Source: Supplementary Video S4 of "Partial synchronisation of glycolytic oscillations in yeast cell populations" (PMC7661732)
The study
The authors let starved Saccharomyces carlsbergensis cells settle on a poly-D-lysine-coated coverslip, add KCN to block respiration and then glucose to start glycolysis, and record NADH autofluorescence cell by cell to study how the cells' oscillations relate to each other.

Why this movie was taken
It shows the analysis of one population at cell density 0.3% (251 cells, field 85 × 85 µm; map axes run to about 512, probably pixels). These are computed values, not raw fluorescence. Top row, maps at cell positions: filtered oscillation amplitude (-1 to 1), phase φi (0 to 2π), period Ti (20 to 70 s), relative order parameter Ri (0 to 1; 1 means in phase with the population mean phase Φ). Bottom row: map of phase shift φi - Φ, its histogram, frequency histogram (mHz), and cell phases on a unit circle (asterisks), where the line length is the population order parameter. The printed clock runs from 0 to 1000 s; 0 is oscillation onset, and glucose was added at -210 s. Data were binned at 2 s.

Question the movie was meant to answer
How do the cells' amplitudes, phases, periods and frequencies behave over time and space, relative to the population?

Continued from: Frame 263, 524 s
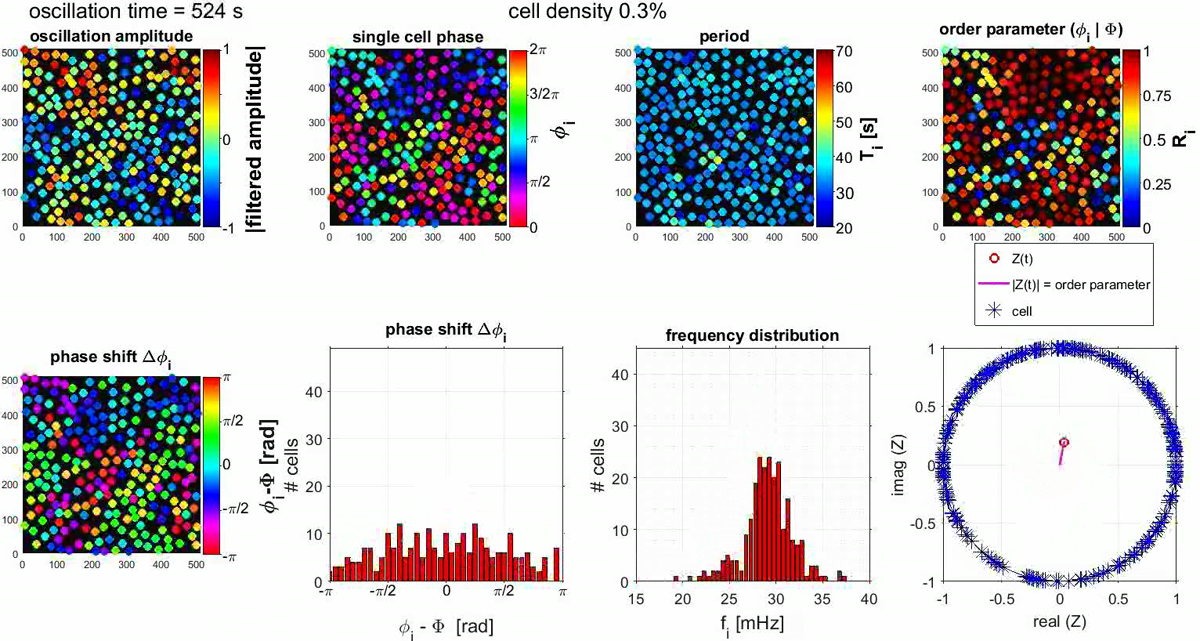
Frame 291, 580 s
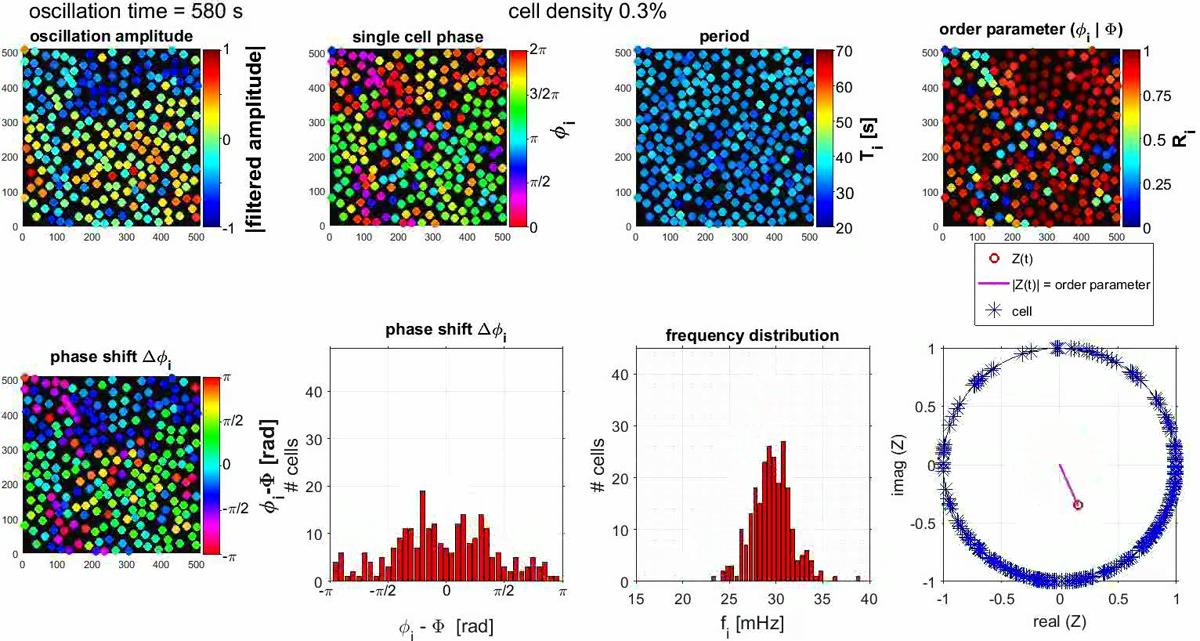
The yeast cells are regaining partial synchrony, and the half of the field that had fallen out of step is rejoining. The order parameter climbs steadily from about 0.2 to 0.37, matching the earlier plateau. High Ri now covers much of that second half, leaving low values mainly in a middle band and one corner, so phase slipping has probably eased there.

Alignment is incomplete: phase shifts form two lobes near ±π/4, with antiphase cells depleted. The half that stayed coherent appears to lead, with many cells near their NADH minimum while the other half is mixed or still high. Phase maps thus suggest two neighbourhoods roughly a quarter cycle apart, without a resolved travelling front.

The mean phase made 1.6 turns in 56 s (28.6 mHz), so it no longer clearly trails the cells. Frequencies sharpened briefly near 29 mHz, then broadened to 28-31 mHz while order kept rising. Weak acetaldehyde coupling could explain this recovery; differently paced regions drifting back into alignment could too.

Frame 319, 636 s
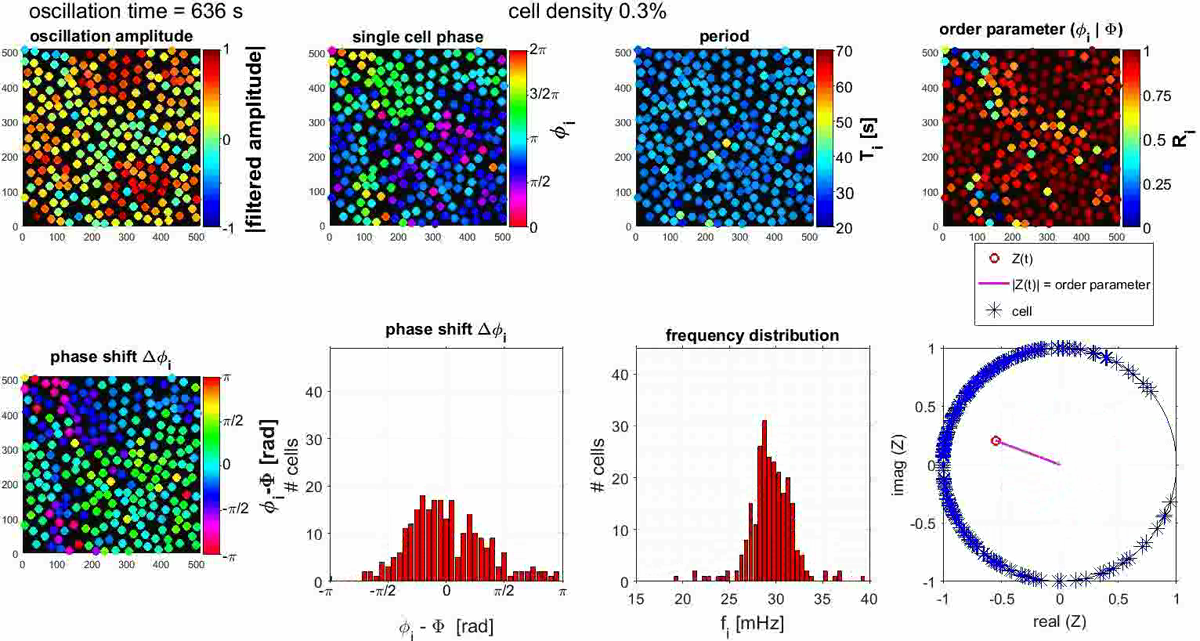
The yeast cells have moved past the earlier plateau into their strongest synchrony so far, with most now sharing one glycolytic rhythm. The order parameter climbs from 0.37 to about 0.59, far above the 0.06 expected by chance. The two phase lobes have merged into one hump mostly within π/2 of the mean, and antiphase cells are scarce. NADH now stands above zero in most cells. The collective swing exceeds that of the earlier plateau although each cell's own swing is smaller (about 0.5, against 0.7 at 268 s), so alignment alone has made it grow.

The leading half still runs ahead, reaching its NADH minimum near 618 s against about 624 s in the other half. Its lead has narrowed from about a fifth to a tenth of a cycle. No travelling front is resolved between them. Ri is high almost everywhere except a middle band, one corner and scattered cells.

The mean phase made 1.6 turns in 56 s (29 mHz), now matching the cells' peak. Most frequencies still span 27-32 mHz, so order growing steadily over this spread favours mutual pulling, probably through acetaldehyde. Regions drifting together could still contribute; continued order beyond this alignment would weaken that explanation.

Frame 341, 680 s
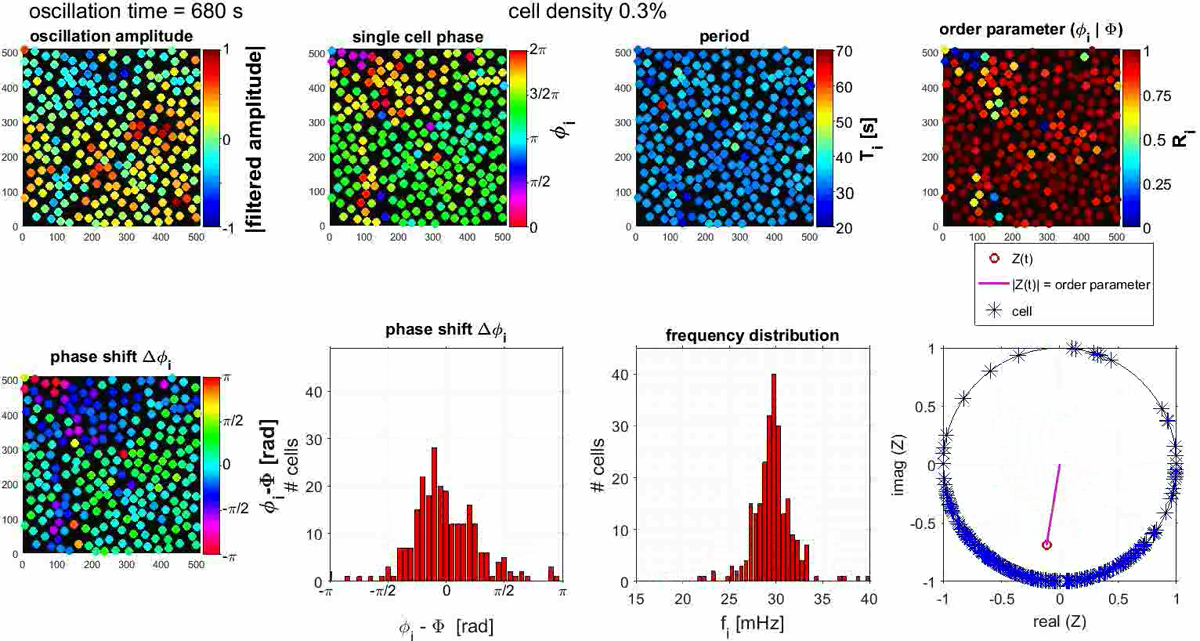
The yeast cells are still pulling into step: the shared glycolytic rhythm is now the strongest so far and includes most of the population. After pausing near 0.6 until about 650 s, the order parameter climbed steadily to 0.70, phase shifts drew into a taller central hump, and few cells remain in antiphase. NADH falls below zero in most cells near 658 s and is above it almost everywhere near 672 s.

The cells' frequency peak stands at about 40 cells near 29.5-30 mHz, but it reached that height briefly near 256 and 542 s, when order was low, so it does not prove that their paces have converged. The mean advances at 29 mHz. Phases tightening while paces still differ favour mutual entrainment, probably through acetaldehyde, over regions drifting past alignment.

The middle band has largely regained high Ri, leaving low values mainly in one corner and along its adjoining edge. NADH falls first towards that corner, then across the rest within about 8 s. This graded delay revises my "no front" reading: a shallow phase wave is possible, though a local pace difference could produce the same gradient.

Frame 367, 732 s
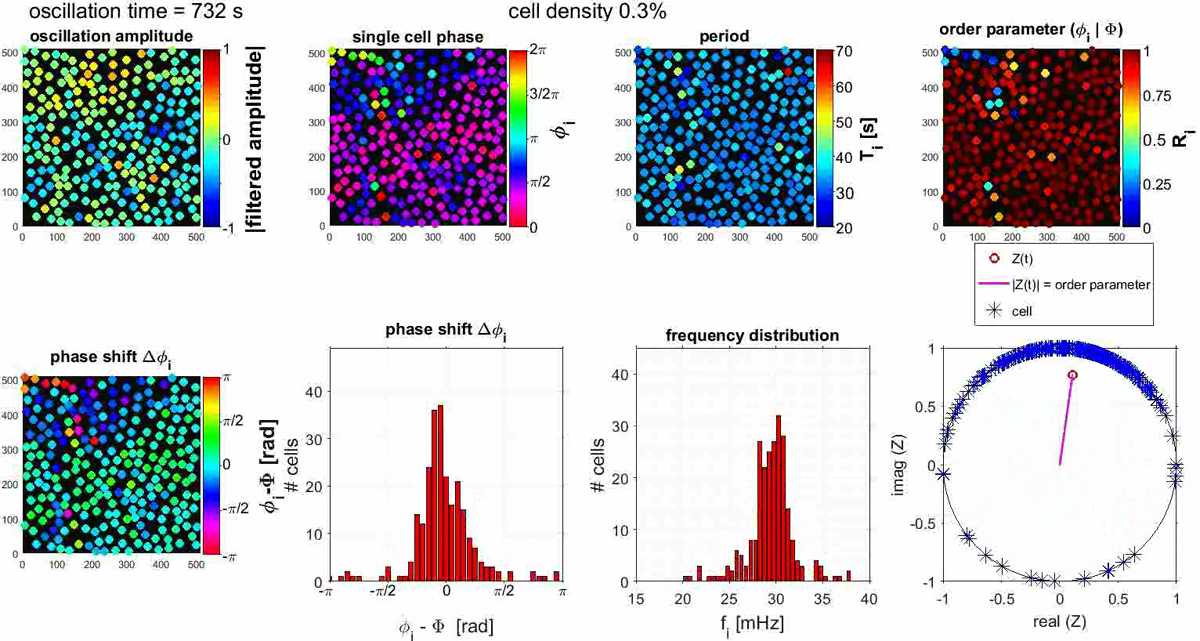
The yeast cells are tightening their shared glycolytic rhythm further, mainly because cells within each region are drawing together. The order parameter held near 0.70-0.72 until about 706 s, then rose to 0.78, the highest so far, as the phase-shift hump narrowed and its shoulder towards π/2 shrank. Order rose inside both halves, from about 0.57 to 0.68 and from 0.79 to 0.89. The leading half still turns upward first, and its lead shrank from about 0.07 to 0.04 of a cycle, but closing so small a gap adds little. NADH falls below zero in most cells near 688 s, rises above it almost everywhere near 706 s and falls again near 724 s.

Individual NADH swings keep weakening, to about 0.4, half their early maximum, while synchrony rises; better alignment keeps the collective swing at its peak.

The cells' frequencies did not converge: after about 700 s the peak broadened to 28-31 mHz with a slow tail. The mean still advances at 29 mHz. Persistent differences of 3 mHz would have slid cells almost half a cycle apart since 580 s, yet order has only grown, strengthening the case for mutual entrainment, probably through acetaldehyde. Low Ri is now mostly confined to one corner, where a few cells remain near antiphase.

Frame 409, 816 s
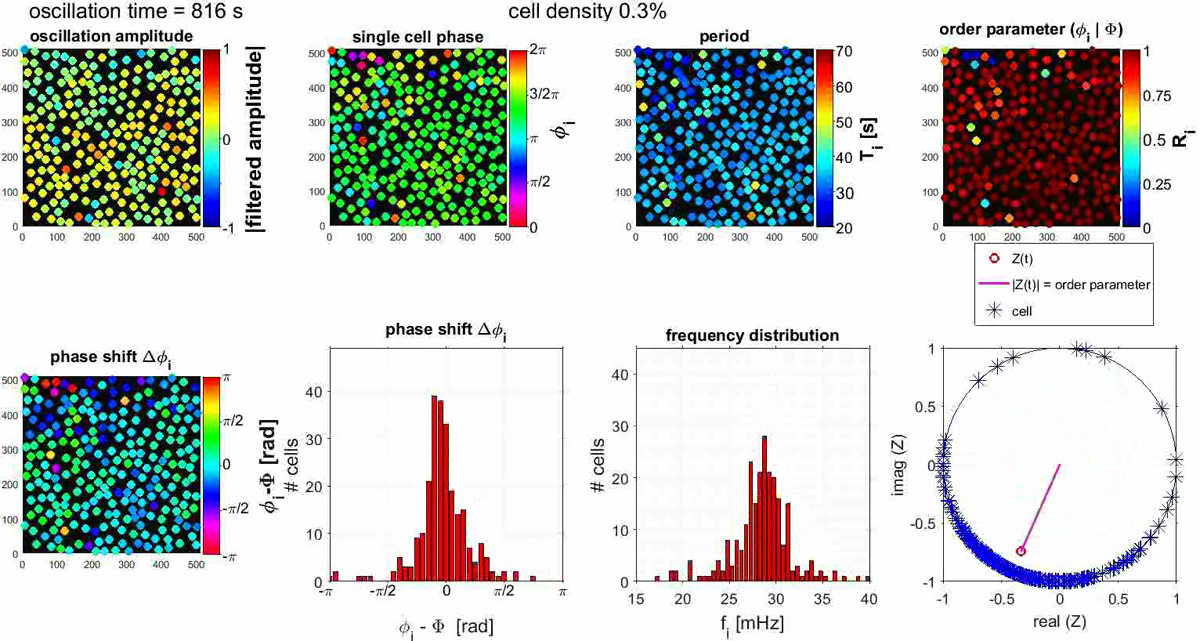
The yeast cells now hold strong, nearly field-wide synchrony, with recruitment slowing towards a plateau. The order parameter was 0.76-0.78 until about 760 s, reached about 0.83 by 788 s and has stayed near 0.82, with the phase-shift peak slightly taller and its antiphase tails thinner. NADH swings together over more than two cycles, and the lead of one half over the other has shrunk to nothing measurable. In the corner that had low Ri, more cells now track the mean, but several remain well out of phase.

The mean rhythm advances steadily at 29 mHz, while measured frequencies span tails from 17 to 40 mHz. Real differences that large would scatter phases, so much of this spread is probably estimation noise; my earlier 3 mHz drift argument for entrainment was therefore overstated. Sustained locking still fits acetaldehyde coupling.

NADH swings are damping even as order peaks: the typical cell's swing fell from about 0.4 to 0.3, continuing a decline under way since before 200 s, and the collective swing has now begun to shrink too. Glucose running down could cause this, and weaker swings would make frequency estimates noisier. Smaller cycles may also be easier for a messenger to shift in phase, which could help order rise as swings fall.

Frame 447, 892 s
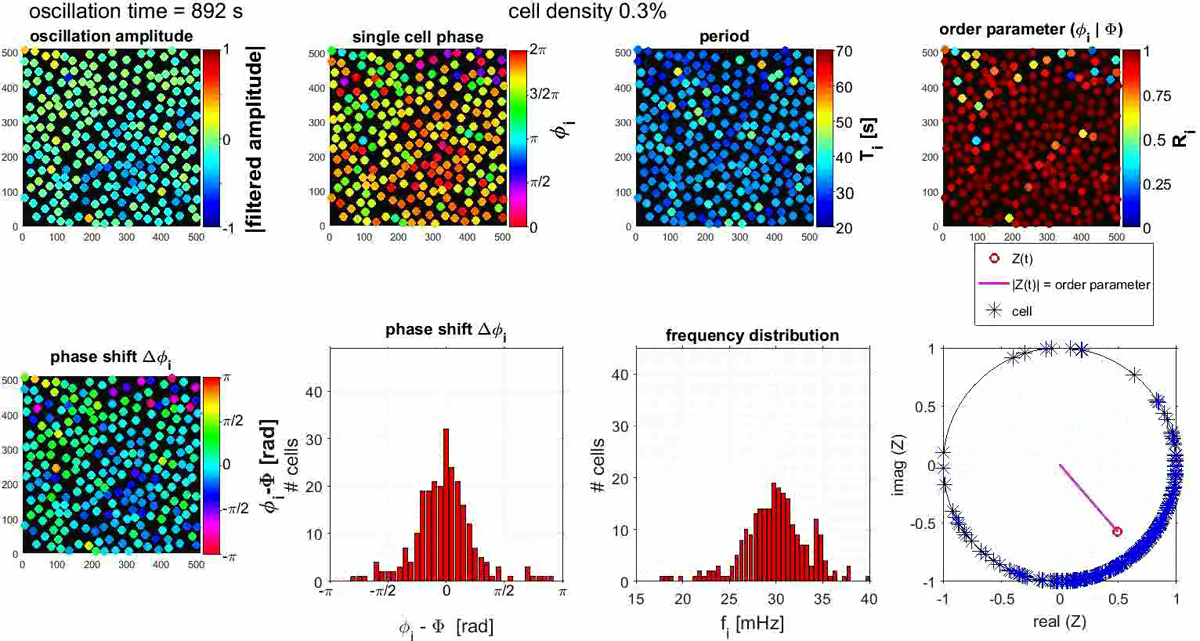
The yeast cells keep a strong common glycolytic rhythm, but their synchrony has levelled off and is starting to loosen. The order parameter stayed near 0.80 until about 866 s, then slipped to about 0.75, and the phase-shift hump is now lower and wider. The mean phase still advanced 2.2 turns in 76 s (29 mHz), so the collective pace has not changed.

The order of turning between the halves has reversed. The half that led until about 760 s now lags slightly, by about a twentieth of a cycle, and the other half is nearer its NADH minimum. The swap came gradually, through zero lead near 820-840 s, as expected if regional paces or conditions shift slowly; it argues against a fixed pacemaker region. Low Ri runs along one edge of the half that now lags and appears in scattered cells.

Measured frequencies have broadened to 27-33 mHz around a lower peak near 30 mHz, with a small group near 34-35 mHz. NADH swings keep damping: the collective peak is lower near 880 s than near 842 s, and the typical cell's swing has fallen from about 0.3 to 0.2. Falling glucose could be shrinking the swings, weakening acetaldehyde exchange and making phase estimates noisier. The loss of order is still small, so a passing fluctuation remains possible.

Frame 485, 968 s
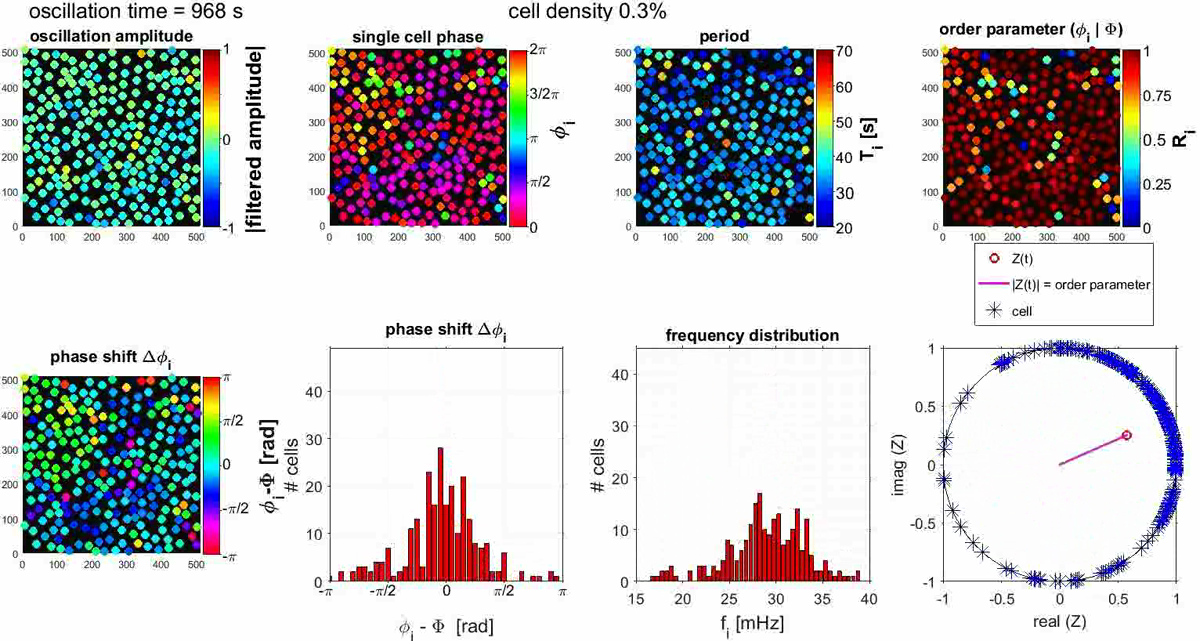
The yeast cells are now clearly losing synchrony, so the decline I called possibly passing at 892 s is real, although most still share one rhythm. The order parameter eases from 0.76 to 0.72 by 930 s, drops further to about 0.65-0.68 near 942-948 s and is now about 0.62. The phase-shift hump is lower, with a fuller lagging and leading skirt, and measured frequencies have flattened across 25-34 mHz without one dominant peak. The mean still makes 2.2 turns in 76 s (29 mHz), slowing perhaps slightly at the end.

Phase order erodes first in the half that led earlier, dropping to about 0.5 near 950 s while the other half stays near 0.8, and then in the middle of the field, where low-Ri cells multiply. The half that slipped during the earlier slump is now the more coherent one and runs ahead, by about a tenth of a cycle.

NADH swings are weaker again, about a fifth of their early maximum in a typical cell, so that near mean phase 0 most cells sit only slightly below zero. Falling glycolytic flux as glucose runs down would probably shrink each cell's acetaldehyde pulses and loosen coupling. Small swings and the nearby end of the record also make phase estimates noisier, so some of this loss may be apparent.

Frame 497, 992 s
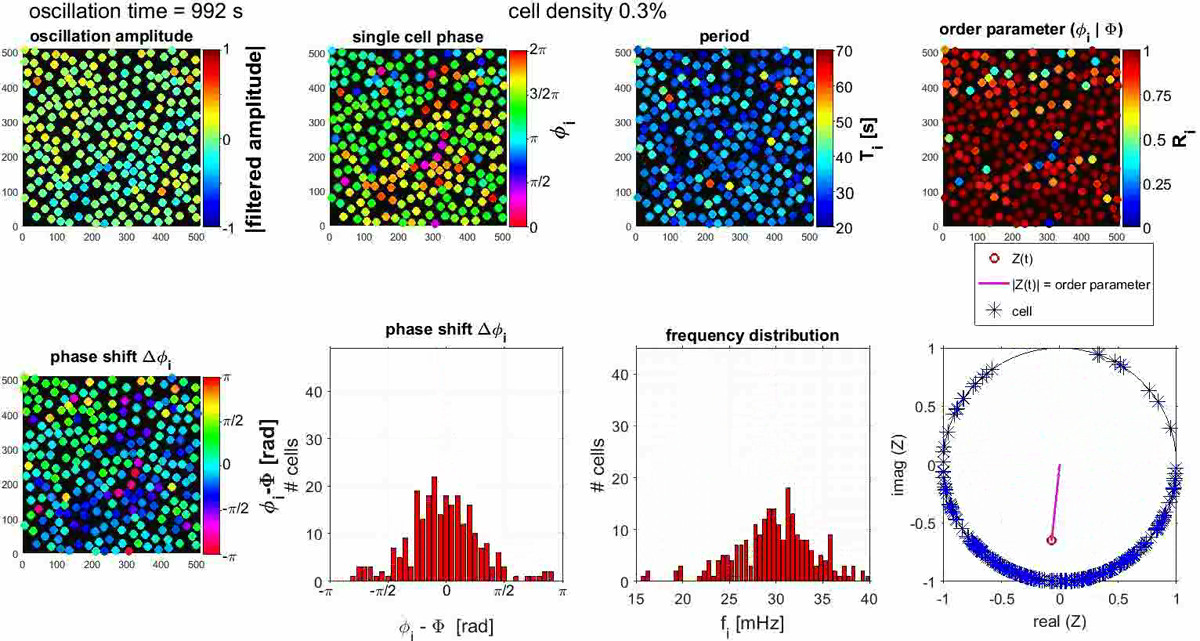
The yeast cells have stopped losing synchrony and end the record in partial step. The order parameter holds at 0.62-0.67 throughout, so the fall described at 968 s has paused rather than continued. The phase-shift peak is lower, but about nine in ten cells remain within π/2 of the mean.

The shared glycolytic rhythm still crosses the field with a delay, in the reversed order. NADH rises weakly first in the half that slipped during the earlier slump, peaking near 980 s, and is already declining there while much of the other half stays slightly positive, about a tenth of a cycle (3 s) behind. The mean phase advances evenly by two thirds of a turn in 24 s (28 mHz), slightly slower than before and below the cells' broad 29-32 mHz peak.

This weak swing fits shrinking acetaldehyde pulses as glucose runs down, with enough coupling left to hold most cells. The middle of the field has not recovered: its cells stay less ordered (about 0.6) than most others. Filtering near the record's end could distort phases, frequencies and amplitudes, so the slowing is not certain.

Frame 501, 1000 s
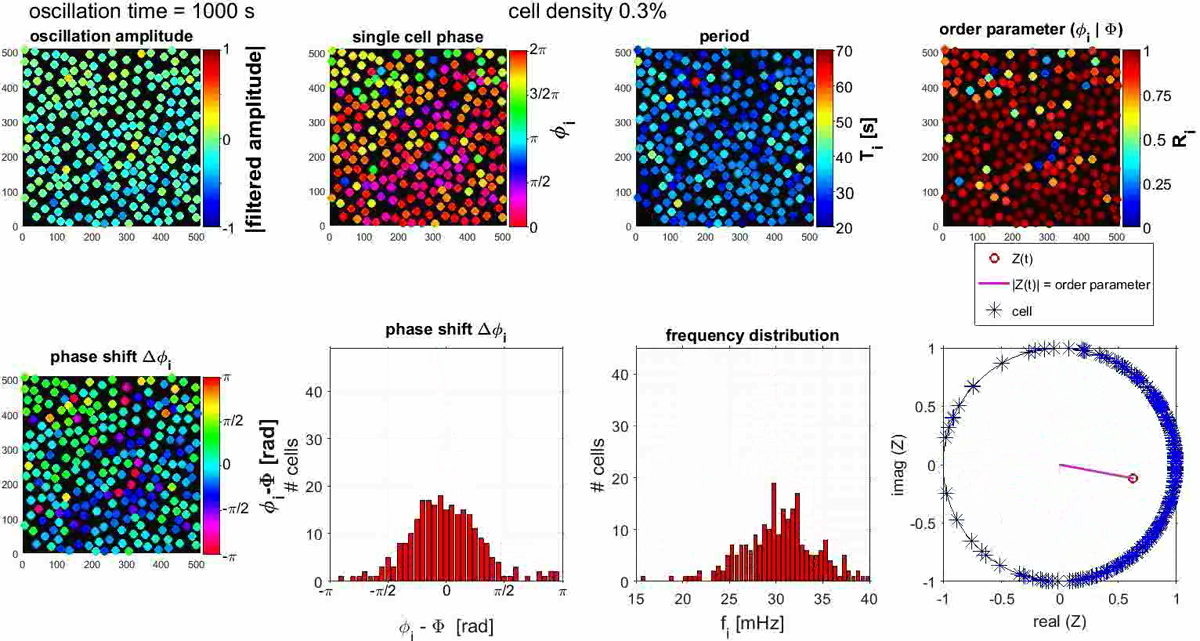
The yeast cells end the record in steady partial synchrony, sharing a glycolytic rhythm whose NADH swing is now weak. The order parameter holds at about 0.65, with most cells still within π/2 of the mean and only a few in antiphase. As the mean phase nears 0, NADH slips slightly below zero across most of the field, much shallower than earlier minima. The typical cell's swing has shrunk gradually to about a fifth of its early maximum, which fits falling glycolytic flux; filtering at the record's edge cannot account for a decline that long.

The mean phase advances almost a quarter turn in 8 s (about 29-30 mHz), matching the cells' 29-32 mHz peak, so the slight slowing noted at 992 s was not sustained. The half that now leads, which lagged before 800 s, has already passed phase 0 while much of the other half still approaches it, so the reversed delay persists.

Over the whole record, cells moved from scattered phases through brief partial order and its loss to strong synchrony, then loosened, and synchrony grew while individual swings were already fading. That favours weak, probably acetaldehyde-mediated coupling, but these maps do not measure the messenger.

